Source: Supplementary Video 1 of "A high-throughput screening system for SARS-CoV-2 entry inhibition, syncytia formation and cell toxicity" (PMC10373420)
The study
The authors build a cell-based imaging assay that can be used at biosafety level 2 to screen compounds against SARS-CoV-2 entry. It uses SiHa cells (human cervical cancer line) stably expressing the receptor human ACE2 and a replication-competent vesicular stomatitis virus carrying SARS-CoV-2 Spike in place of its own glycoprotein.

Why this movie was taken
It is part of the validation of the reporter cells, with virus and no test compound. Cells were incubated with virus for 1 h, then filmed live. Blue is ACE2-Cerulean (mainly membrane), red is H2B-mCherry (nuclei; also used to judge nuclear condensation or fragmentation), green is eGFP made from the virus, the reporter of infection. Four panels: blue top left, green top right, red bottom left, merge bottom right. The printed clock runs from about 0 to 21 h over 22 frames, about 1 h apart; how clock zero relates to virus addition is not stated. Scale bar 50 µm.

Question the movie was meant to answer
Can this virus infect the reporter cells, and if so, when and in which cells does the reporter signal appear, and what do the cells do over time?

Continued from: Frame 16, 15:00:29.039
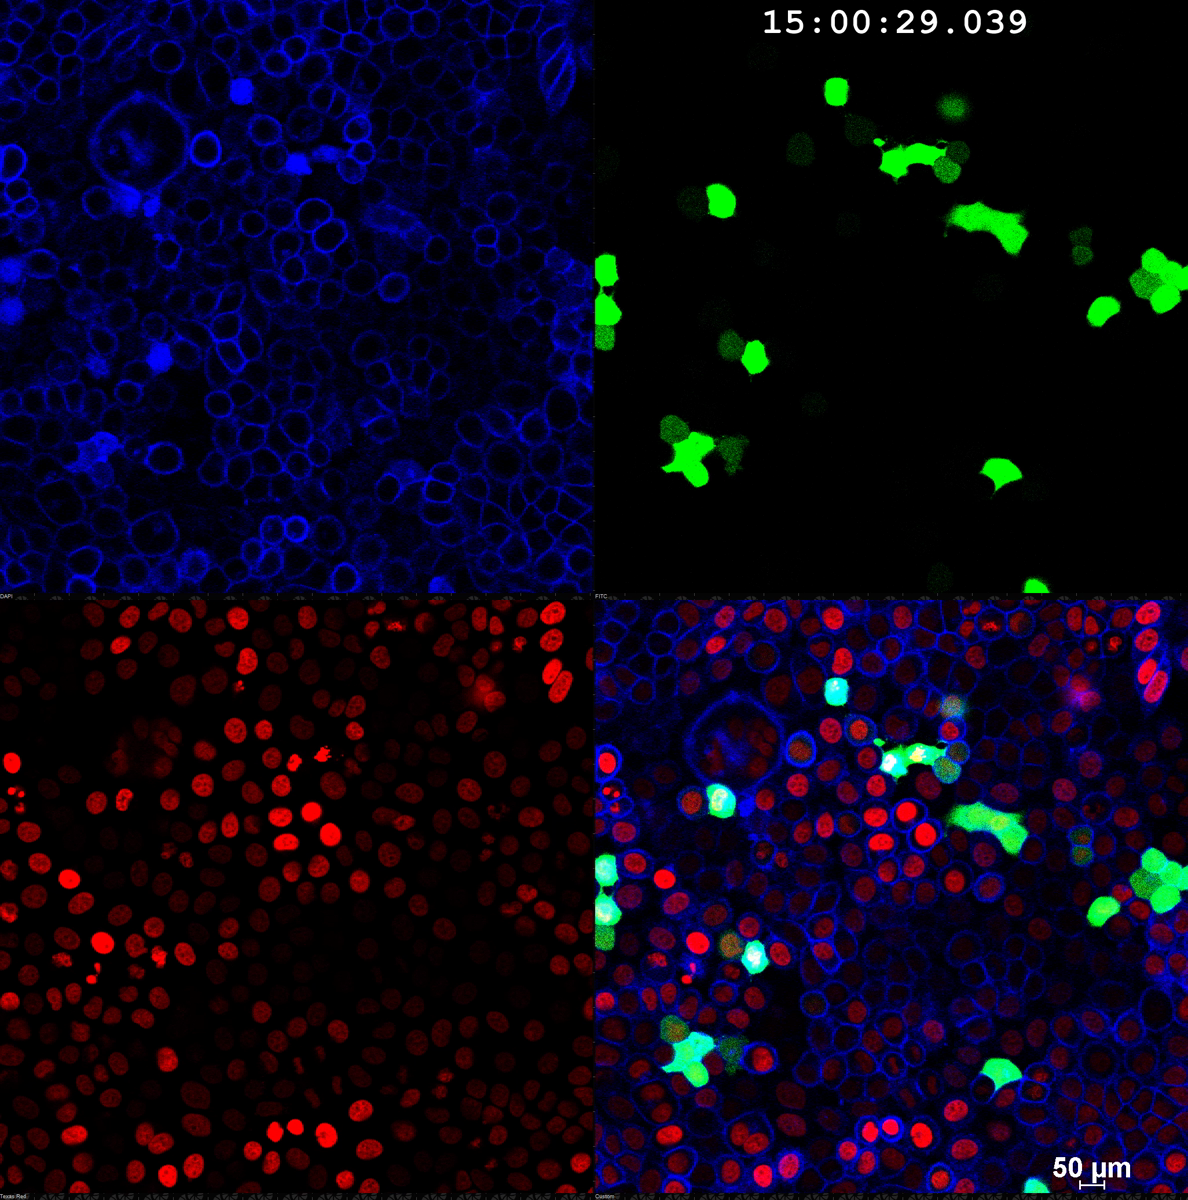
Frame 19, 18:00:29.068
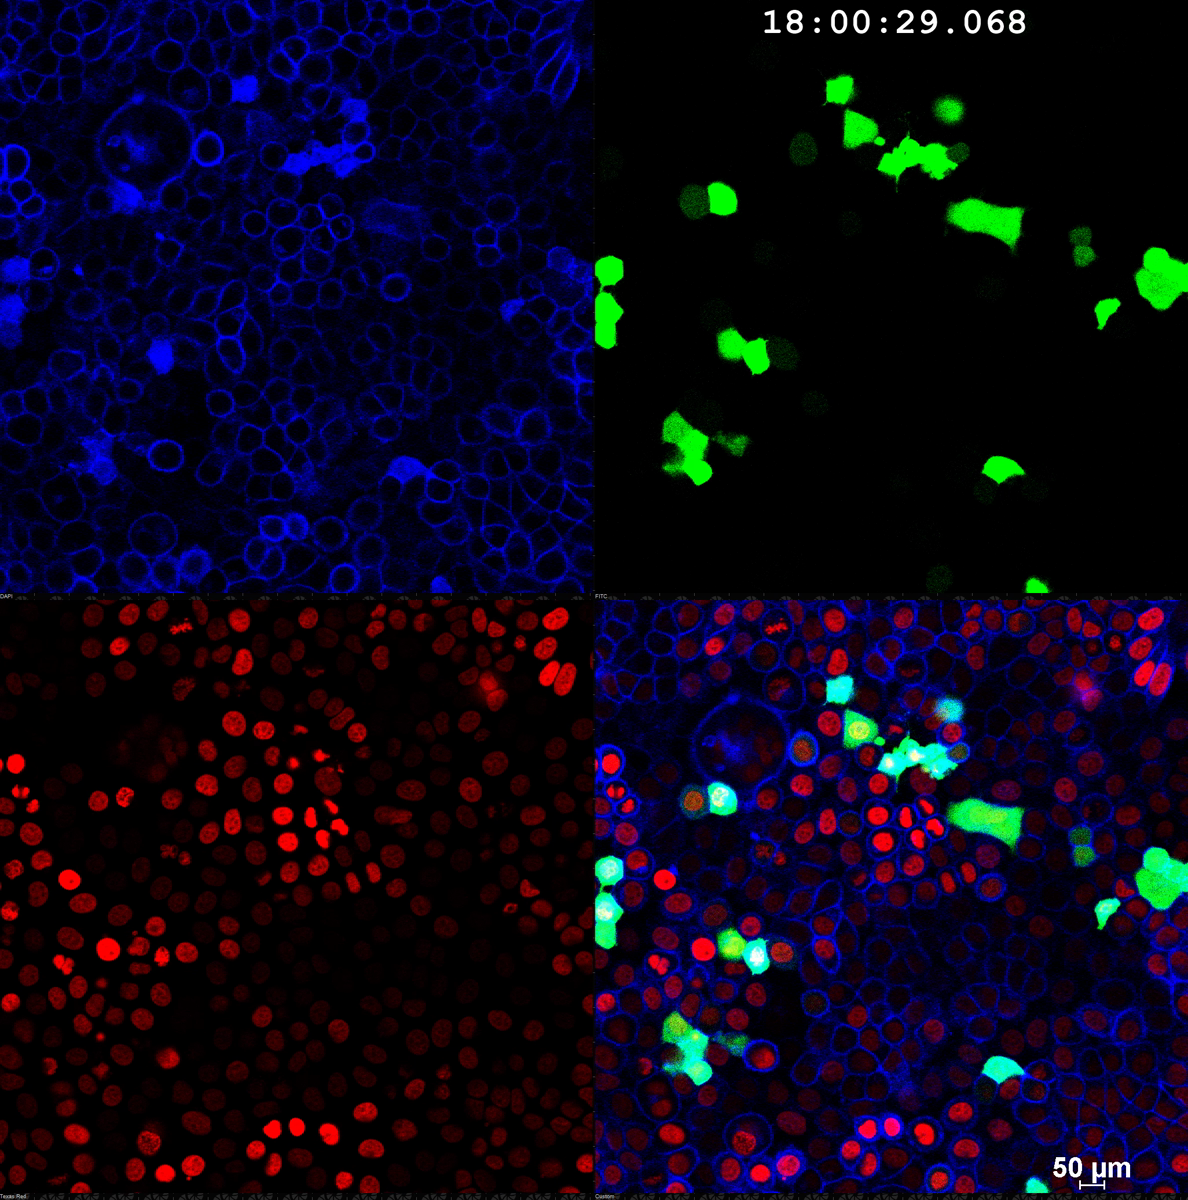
Cell-to-cell spread of infection now dominates, through both progeny virus and fusion. The cell beside the upper dying pair and a neighbour of a formerly solitary infected cell go from faint to bright over 3 h, each keeping its own H2B-mCherry nucleus. That graded rise fits replication after entry by progeny virus better than cytoplasm pouring in. Very faint eGFP now appears on the solitary cell's other side and below the lower-right infected cell. The pair of sister cells near the fused body about doubles its eGFP but stays well behind, perhaps because of low virus dose, defective genomes or host defences.

A new fusion occurs in the right-hand cluster between 16 and 17 h. A cell that had brightened gradually behind a clear boundary evens out with its brighter neighbour: the dim cell jumps, the bright one falls slightly, and the two nuclei then lie together. The upper cells of that cluster keep ACE2 boundaries. The older fused body gains no clear new partner; the recruited nucleus joins the first two by 17 h and its lobed outline smooths into a block, as expected under one shared cortex.

Damage advances: one infected cell contracts sharply between 15 and 16 h, then stays small, and the upper cluster becomes ragged and blebbed as a neighbour brightens within it. Nearby uninfected cells still complete mitosis, with metaphase plates at 17 h and separated chromosome sets at 18 h.

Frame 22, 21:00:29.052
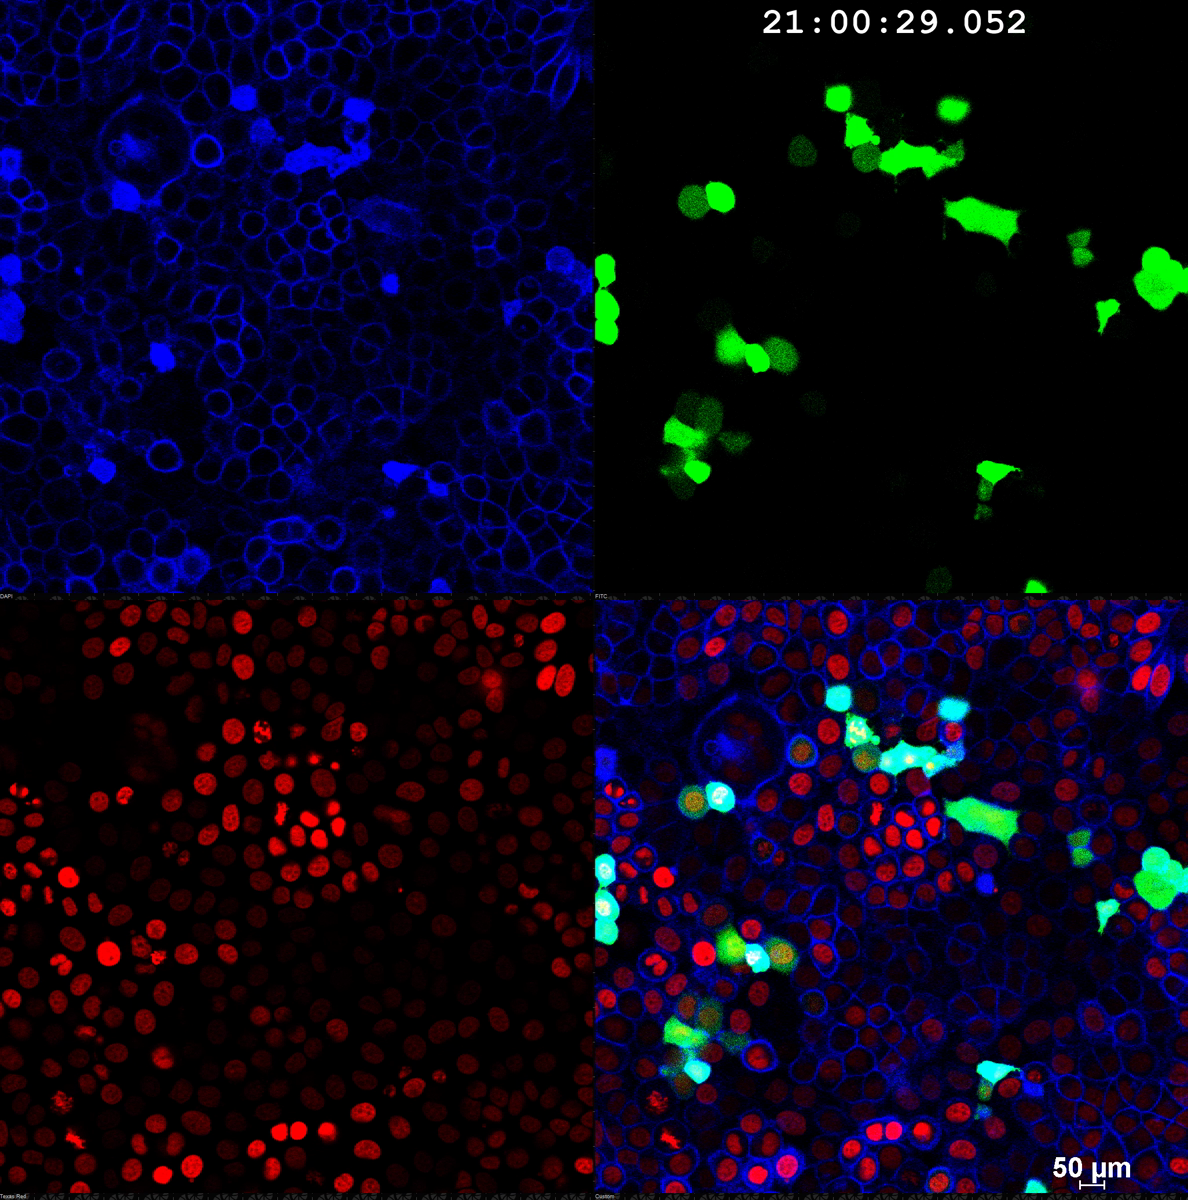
Infected cells are now dying while the virus keeps reaching their neighbours. The triangular upper infected cell keeps a round nucleus through 20 h, though its H2B-mCherry has gathered into a rim; by 21 h the chromatin has broken into bright clumps and the body has shrunk, a fast collapse typical of apoptosis. A cell between it and the upper cluster has meanwhile gained eGFP, and other faint positives emerge or brighten around established clusters, in keeping with progeny virus spreading locally. The lower-right infected cell blebs at 20 h.

Viral output and death are not tightly linked: the recipient below that cell collapses into small bodies between 19 and 21 h while still dim. A cell below the fused body, with barely detectable eGFP, collapses between 18 and 19 h; its H2B-mCherry shrinks to bright specks and its ACE2 outline condenses into a compact bright body. The fused body, by contrast, holds high eGFP with little diffuse ACE2, so much of the diffuse ACE2 signal elsewhere probably comes from cell condensation rather than bleed-through.

The fused body shrinks by about a tenth and gains no clear partner. The eGFP-positive merged bodies appear to hold only two or three nuclei, so no large eGFP-positive syncytium has formed by 21 h. Most cells remain eGFP-negative, and some enter metaphase, although a few show fragmented nuclei.

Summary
ACE2-bearing SiHa cells take up a vesicular stomatitis virus that enters through Spike; once inside, its polymerase makes eGFP. No cell shows eGFP at 0 h. At least three scattered cells are faintly positive by 3 h and about ten are clearly positive by 6 h, probably reflecting separate entries from the inoculum. Two infected neighbours become one evenly labelled body with two nuclei by 7 h; it gains a third cell, with its nucleus, between 14 and 15 h. Two cells of the right-hand cluster even out their eGFP and merge between 16 and 17 h. These events fit Spike–ACE2 fusion well. From 12 h, and clearly from 15 h, cells touching infected ones brighten gradually while mostly staying separate, as expected if progeny virus enters them. Damage proceeds alongside: the upper infected pair blebs and collapses with clumped chromatin at 11–13 h, others contract, and another nucleus breaks up by 21 h. By 21 h the infection forms local foci; its eGFP-positive merged bodies appear to hold only two or three nuclei. Most cells remain eGFP-negative, and some still divide.

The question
The movie clearly shows viral gene expression in these cells, first detectable by 3 h on the clock, in scattered cells not obviously richest in ACE2 (0, 3 and 6 h). It shows fairly well that later signal gathers around infected cells (12–21 h), that some neighbours merge (7, 15 and 17 h), and that some infected cells bleb, shrink or fragment their nuclei (12, 13 and 21 h). Fusion is supported by eGFP evening out, lost boundaries and nuclei drawing together; entry by progeny virus is inferred, and slow primary infection remains possible. A companion movie of uninfected cells, in a much smaller field, shows no eGFP or fusion over 21 h, and two companion movies of infected cells show multinucleate eGFP-filled bodies. Time since virus addition is unknown here. Without ACE2-negative or Spike-blocked controls, the movie does not prove receptor dependence or that the virus causes each death.

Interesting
First, the giant cell fuses while eGFP-negative: an internal ACE2 boundary opens between 3 and 4 h, a small neighbour is absorbed between 8 and 9 h, and their nuclei cluster, yet eGFP stays at background to 21 h. Spike on incoming particles might bridge the cells, Spike might come from an undetected infection, or the fusion might not need virus. Fusion is fairly certain, its cause is not; Spike-blocking antibody, a viral polymerase inhibitor and large mock-infected fields would separate these.

Second, at least two fragmented nuclei in cells with little or no eGFP at 15 h belong to cells that were in mitosis at 13 h, one of which still split into two outlined daughters. Failed mitosis is therefore likely there, but whether infection, imaging or the cell line causes it is unknown; mock-infected movies, caspase reporters and viral RNA staining would help.

Third, eGFP brightness and survival are loosely linked: a dim recipient and a barely positive cell collapse, while some isolated cells stay barely positive from about 9 h to the end. A slow pair, sisters born between 3 and 5 h, brightens only gradually. Low dose, antiviral state or defective particles, which are known to delay VSV reporter expression and slow spread (PMC4984635), might explain this. Confidence is moderate, from few cells; an interferon-response reporter, JAK inhibition and single-cell viral RNA sequencing could test it.

